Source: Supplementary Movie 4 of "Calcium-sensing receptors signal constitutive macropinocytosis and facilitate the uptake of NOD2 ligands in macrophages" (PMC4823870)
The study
The authors work mainly with primary human monocyte-derived macrophages, grown from donor blood. They compare the fluid uptake (macropinocytosis) these cells perform without added stimulus with uptake induced by growth factor, and test the role of extracellular calcium, a cell-surface calcium receptor and downstream lipid signals.

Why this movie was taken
It is the untreated condition for a lipid probe, to be compared with a matching movie of cells given a calcium-receptor inhibitor. A macrophage was transfected with PH(Akt)-GFP, a GFP-tagged protein domain that binds the lipid PtdIns(3,4,5)P3. The single greyscale channel is GFP; brighter means more probe. Imaged live by spinning disc confocal microscopy in calcium-containing medium, with no inhibitor mentioned. One panel, one image every 15 s for about 10 min (40 frames in the file). No clock or scale bar is visible in the first and last frames.

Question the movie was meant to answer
Where in a resting macrophage is the PtdIns(3,4,5)P3 probe found, and does its distribution or the cell outline change over time?

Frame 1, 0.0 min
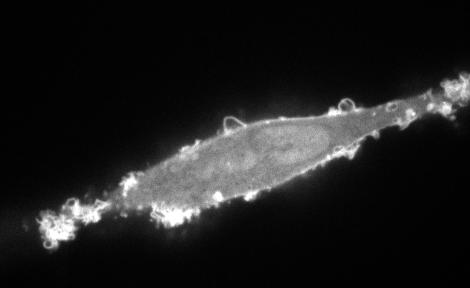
This human macrophage appears to be maintaining PtdIns(3,4,5)P3-rich ruffles without added growth factor, the membrane activity expected of a cell that drinks constantly. In other macrophages, PI3-kinase makes this lipid in ruffles and cups at the inner face of the plasma membrane; blocking the kinase prevents cups from sealing, while ruffles can still form (PMC4310286, PMC8355319). The study asks whether extracellular calcium, sensed by a surface receptor, sustains this signalling, so this untreated cell is the reference for the inhibitor movie.

The cell is stretched into a spindle, and PH(Akt)-GFP is strongest in tangled folds at both tapered ends and in patches along the flanks, with a thinner rim over the smoother membrane between them. Unbound probe fills the cytoplasm and also the oval nucleus, which small GFP fusions can enter. The same domain also binds PtdIns(3,4)P2 (PMC8355319), so it reports PI3-kinase products rather than one lipid alone. Thin-walled loops project from one flank and probably are ruffles or open cups cut in cross-section; a small ring inside the narrower process could be a new macropinosome or a fold still open to the medium. Stacked membrane probably adds to the brightness of the folds, so without a general membrane marker their lipid enrichment cannot be measured exactly. One frame cannot show whether they are moving.

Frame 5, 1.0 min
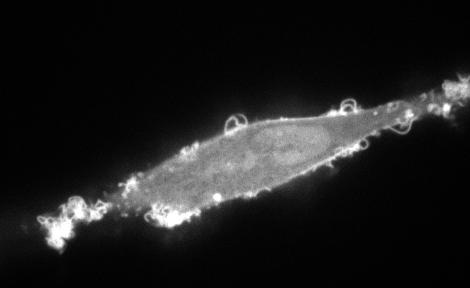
The macrophage is actively ruffling without added growth factor: within a minute, PtdIns(3,4,5)P3-bearing folds grow and curl, while the spindle-shaped body and nucleus stay in place. On the lower flank of the narrower process, a thin loop appears by 15 s and widens steadily. The large loop on the opposite flank keeps its shape until about 45 s, then broadens and shows a curled inner fold; its neighbour gains a second arc, and a small ring takes shape on the lower flank near the nucleus. At the far tapered end, a domed fold swells while the ring at the tip becomes crowded with membrane.

Actin polymerisation probably pushes these sheets outward, with PI3-kinase supplying the lipid locally, since the probe stays on the moving folds and the smoother membrane remains dimmer. The curling looks like cup formation, but no loop clearly seals and moves inward, so fluid uptake is not yet shown. The small ring in the narrower process persists, leaving its identity open.

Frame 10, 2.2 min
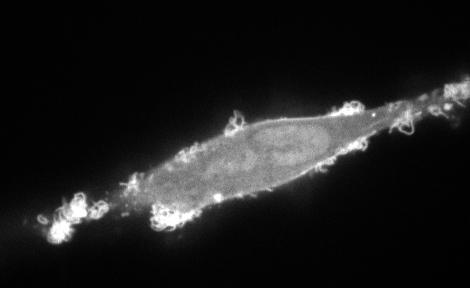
The macrophage is now folding back many of the sheets it had raised, while keeping its PtdIns(3,4,5)P3 signal on them. The large loop on the flank near the nucleus narrows from about 1.5 min and crumples into a tuft by 2.2 min. Its neighbour flattens into a dense patch, and the loop on the narrower process shrinks and becomes jagged. New protrusion continues alongside: a thin fold extends from the opposite flank until about 2.0 min, then curls back towards the cell, and the dome at the far end tightens.

Actin supporting the loops is probably disassembling or contracting, so the membrane buckles. No vesicle of matching size appears in the cytoplasm as they collapse. That favours ruffles falling back without sealing, as many do in other macrophages, although closure outside this optical section remains possible. Because the tufts stay bright, PI3-kinase is probably still supplying lipid there, though crumpled membrane also concentrates the signal.

The nucleus and middle of the body hold still, but the thin ends do not: cytoplasm at the neck of the broader end and along the narrower process has been dimming steadily since the start, as if these parts are thinning or slipping out of the section. Inside the narrower process a stationary bright spot strengthens, perhaps a probe-bearing vesicle, and a faint lengthwise line appears, probably a shallow surface fold.

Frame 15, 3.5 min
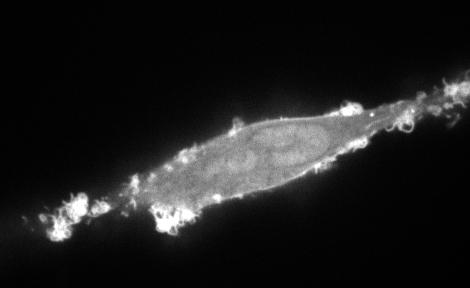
The macrophage is clearing one old ruffle while compacting others, so PtdIns(3,4,5)P3-rich membrane is now turning over locally. The crumpled tuft on the flank near the nucleus shrinks steadily and by 3.5 min is small and dimmer, and a compact bright patch on the opposite flank also fades. This qualifies the earlier view that tufts keep their lipid supply: once a fold is resorbed, the signal goes too, probably because PI3-kinase input drops and phosphatases remove the lipid, although unstacking membrane or a move out of the section would also dim it.

The large cluster at the broader end of the body changes from open loops into a dense mass with a few dark gaps. These may be cup lumens or trapped medium, but none is seen detaching and moving inward. New folding continues: a small curved fold appears from about 2.8 min at the base of the far process, and fine projections sprout at the opposite tip by 3.5 min. Ruffling therefore continues at the cell's ends, while the smoother rim and nucleus barely change.

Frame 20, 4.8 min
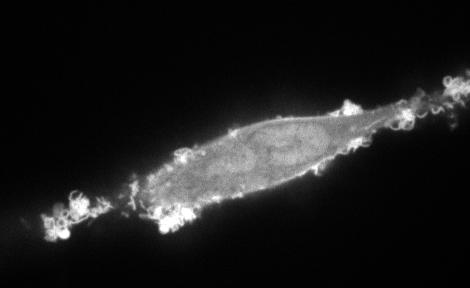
The macrophage is now rolling new PtdIns(3,4,5)P3-rich folds into curls and rings, the geometry expected of cups narrowing their openings. At the tip of the narrower process, a fold forms a hook by about 4.2 min and looks like a nearly complete ring by 4.5 min. Over the dome at the far end, short hooks lengthen into an arch. On the flank beyond the nucleus, small patches open into a loop as the old tuft nearby sinks almost to the rim, so new folding accompanies resorption.

Actin growing along the sheet edges probably drives the curling, but a ring in one section may still be open above or below, and none moves into the cytoplasm. In the far-end cluster a smooth, bright ball stands at 4.5 min where a small dark-centred ring was visible until about 4.2 min. A cup filling in or collapsing, packed membrane, a sheet seen face-on or a small bleb could all give this; the signal there is at the camera or display limit, so a fluid-filled lumen cannot be excluded. The bright spot in the narrower process, nearly constant until 3.8 min, is gone at 4.0 min. A loss within 15 s fits a vesicle leaving the section or shedding its lipid.

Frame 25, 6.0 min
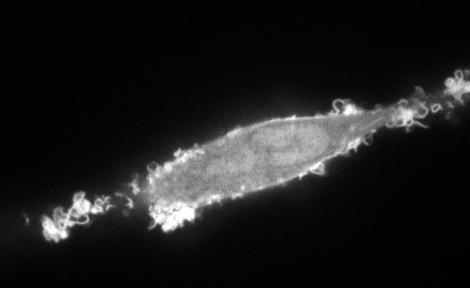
The macrophage is now re-extending folds from sites that had looked spent, so its PtdIns(3,4,5)P3-rich patches behave as recurrent sites of ruffling. From the dense patch at the base of the narrower process, a thin loop emerges by about 5.2 min and opens wide by 5.8 min. A small fold also opens on the opposite flank and a ring rises at the broader end of the body by 6.0 min, while the loop that had opened on the flank there collapses by 5.2 min into low ruffles. Local PI3-kinase signalling may persist in compact patches as actin pushes membrane out again; in other macrophages a single region rich in Akt-PH probe can also generate repeated folds and cups (PMC8355319).

Along the narrower process, a hook closes into a ring by about 5.8 min but stays at the edge. The earlier ring at the tip fills in to a bright knob while a taller loop rises beside it, so apparent closure there did not demonstrate uptake. The bright ball at the far end shrinks steadily from about 5.0 min and is still a separate, smaller ball at 6.0 min. At the broader end of the body, a rounded rim emerges from about 5.0 min as the cytoplasm beyond it dims, leaving the far-end cluster joined only by faint scattered folds in this section.

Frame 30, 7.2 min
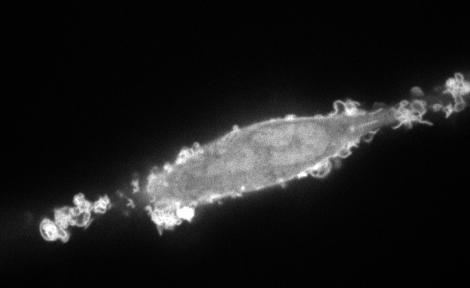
The macrophage keeps ruffling, but its PtdIns(3,4,5)P3-rich folds follow separate local cycles. The ring at the broader end of the body is clearest at 6.3 min, then shrinks and is lost by 7.2 min, while mottled probe gathers in the adjoining cell edge. That fits a fold collapsing onto the surface; no discrete vesicle carries it inward. The closed-looking ring along the narrower process shrinks too: a small hollow remains at 7.0 min and only a faint spot at 7.2 min, leaving resorption, loss of lipid after sealing or exit from the section all possible. The far-end ball merges into its cluster by about 6.5 min.

Elsewhere actin probably still drives protrusion: a small fold beside the nucleus rounds into a wide loop by 6.5 min and then gains inner arcs, and new folds spread near the narrower process's tip. The dense cluster at the broader end loosens as one side condenses into a bright lump. Packed membrane is the simplest reading, but the signal there is at the recording's upper limit, so an internal space could be hidden. Across the cell, the area occupied by brightly labelled folds falls by more than a quarter between 6.0 and 7.2 min, so resorption, loss of lipid or exit from the section outpaces new folding for now.

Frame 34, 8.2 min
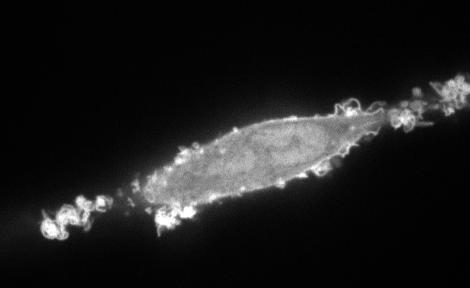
The macrophage is turning linear PtdIns(3,4,5)P3-rich projections into cup-like curls. At the base of the narrower process, a short projection bends into a loop by 7.5 min and rounds up by 7.7 min; a second loop forms beside it by 8.0 min, and the membrane between them brightens. Actin probably bends these sheets while PI3-kinase supplies lipid, but neither loop moves inward, and a neighbouring straight projection merely swings without curling. The older ring in that cluster meanwhile dims and blurs.

At the process tip a pointed sheet spreads from 7.7 min, and the flank tuft near the taper reopens into a smooth loop by 8.2 min, another reuse of an active site. The wide loop beside the nucleus collapses, and the bright lump at the broader end shrinks and breaks up, fitting transient packed membrane. The slow dimming of cytoplasm in the narrower process, under way since the start, now leaves the body ending in a sharp rim at the taper, with a dim gap before the cluster. Both ends of the spindle have now rounded off in this way, so either the cell is drawing cytoplasm towards its middle or the section has come to lie above its thin processes.

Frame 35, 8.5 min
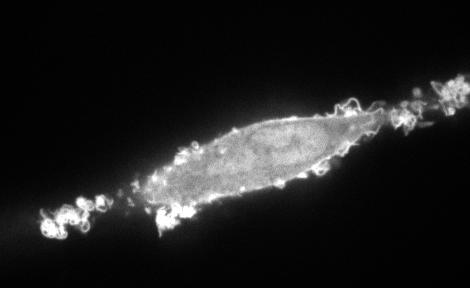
The macrophage continues to reshape its PtdIns(3,4,5)P3-rich folds over this 15 s, while the middle of its body and nucleus hold still. Nucleus, cytoplasm and folds all look brighter together in this frame; nucleus and cytoplasm rise alike by about 12%, as a change in exposure would cause, so this is no rise in lipid.

The reopened loop on the flank near the taper grows slightly taller and more peaked, so that site is still extending, probably by actin growth at the sheet edge. On the flank towards the broader end, a small ring rounds up around a dark centre. It lies outside the cell outline, so it is better read as a curled fold or cup than as an internalised macropinosome. A hazy fold at the edge of the far-end cluster likewise becomes a crisp ring. Both changes are of shape, so they stand despite the brighter frame.

The straight projection at the base of the narrower process dims and blurs even so, having either retracted or tilted out of section. Inside the body, a small bright spot persists at the same place and contrast, without a resolvable lumen; it could be a probe-bearing vesicle or a fold on the cell's upper or lower surface. Fluid uptake therefore remains unproven.

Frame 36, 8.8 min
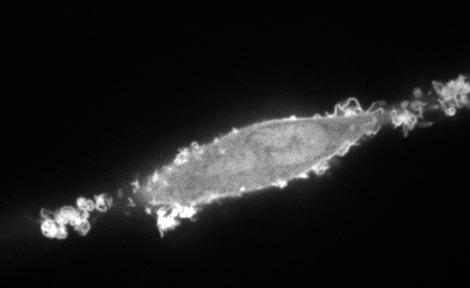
The macrophage keeps ruffling on a 15 s timescale, with some PtdIns(3,4,5)P3-rich folds compacting while others open. On the flank beside the nucleus, a fold with a dark centre shrinks towards the cell edge and its gap partly fills. It could be a cup narrowing or a fold collapsing; no vesicle appears in the adjoining cytoplasm, so collapse is the simpler reading. Near the taper, the tall loop holds its height. At the far end, a pointed projection now looks like a small loop, probably as actin bends the sheet. A small bump on the opposite flank of the body also brightens.

The nucleus and cytoplasm return to the brightness they had before the previous frame, ending a one-frame exposure change, so the general dimming is no loss of probe. Relative to the cytoplasm around it, the bright spot inside the body keeps its contrast and its place. A structure this stationary is neither clearly a vesicle travelling inward nor one losing its lipid.

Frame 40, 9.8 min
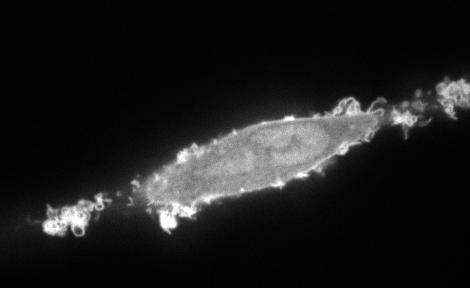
The macrophage ends the recording still ruffling without added growth factor, compacting PtdIns(3,4,5)P3-rich folds at its far end while rounding others into cups. There, neighbouring loops crowd into a denser mass, and a fold on its lower edge becomes a smooth, dark-centred ring by 9.2 min that persists to 9.8 min. This is the geometry expected of a fluid-filled cup or a newly sealed macropinosome, but the ring keeps its probe and stays at the cluster's edge, so closure is unproven. A second loop at the outer tip rounds up by 9.2 min, then turns pointed, so rounding can reverse without uptake.

Near the taper, the tall loop rounds and its neighbour curls into a hook, probably through continued actin growth. The dark-centred ring on the flank towards the broader end loses its outline beside a dense patch, supporting collapse, and the stationary spot inside the body fades by 9.2 min. Over ten minutes, probe-rich ruffles have turned over repeatedly while the nucleus and middle of the body stayed in place. The baseline is not flat, however: the section through both thin ends has lost cytoplasm, and brightly labelled folds cover about a third less area than at the start. The cell may be rounding up and ruffling less, or the section may have shifted; the inhibitor movie has to be read against this drift.

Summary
This macrophage keeps remaking PtdIns(3,4,5)P3-rich ruffles without an added stimulus. In macrophages generally, actin raises the sheets and PI3-kinase loads them with this lipid; some close as macropinosomes, while others lose the probe and recede (PMC8355319). From 0 min PH(Akt)-GFP is concentrated in folds at both tapered ends and in flank patches, with a thinner rim and a diffuse cytoplasmic and nuclear pool. Flank loops widen by 1.0 min, then crumple by 2.2 min. One tuft shrinks and dims by 3.5 min, as expected when membrane and lipid are cleared together. Hooks and rings form at 4.2–4.8 min, and dense patches send out new loops by 6.0 min. Several rings then collapse or fade by 7.2 min, and fresh loops appear at the narrower process and taper by 8.2 min. Ruffling continues to 9.8 min. The nucleus and middle of the body stay in place, but cytoplasm at both thin ends dims slowly from about two-thirds or more of the body's brightness to about a third, and the body comes to end in rounded rims. Cup-like shapes recur, but no fold is clearly followed into the cytoplasm.

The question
The movie answers clearly where the probe is and whether it moves. PH(Akt)-GFP is brightest in surface ruffles at the ends and in flank patches, dimmer along the smooth rim, and diffuse in cytoplasm and nucleus (0.0, 3.5, 6.0 and 9.8 min; the generally brighter frame at 8.5 min is a one-frame exposure change). Ruffle outlines change within 15–60 s. The outline of the body changes much more slowly, shortening from both ends in this section, through thinning of the processes or a shift in focus. Brightly labelled folds also lose about a third of their area, mostly after 6 min. Lipid enrichment is only partly shown, because folded membrane also brightens the signal, the brightest folds are saturated, and the probe also binds PtdIns(3,4)P2 (PMC8355319). Macropinosome closure is not shown. The companion movie appears to follow this same cell after the calcium-receptor inhibitor: there the thin loops retract into blunt, smooth ends over ten minutes, which does not happen here. That supports a role for the receptor in this cell, but it is one cell in sequence, and the untreated signal was already falling.

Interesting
First, spent patches produce folds again, as at the base of the narrower process (5.2–5.8 min) and the flank near the taper (8.2 min). Lasting PI3-kinase or actin scaffolds could mark these sites. Reuse is fairly clear, its cause unknown; image actin, PI3-kinase and a membrane marker together.

Second, the end clusters keep ruffling although their visible cytoplasmic links to the body fade (broader end from about 5 min; narrower process with a sharp rim by 7.5–8.0 min). True isolation is unlikely: in the companion movie the links brighten again as the ruffles retract. Cytoplasm may be traded between body and processes as ruffling rises and falls, or the section may move relative to the cell. I am moderately sure of the continued activity and unsure which explanation holds; z-stacks would test it.

Third, many rings flatten, open or fade at the edge, with none seen to enter the cell. Many cups may abort, or sealed vesicles may lose the lipid quickly or leave the section. A stationary bright spot in the narrower process builds up by 2.2 min and vanishes between 3.8 and 4.0 min, a possible vesicle but without a visible lumen. Confidence is low about which outcome dominates; fast volumetric imaging with fluorescent dextran and a lipid-independent membrane marker would separate these.

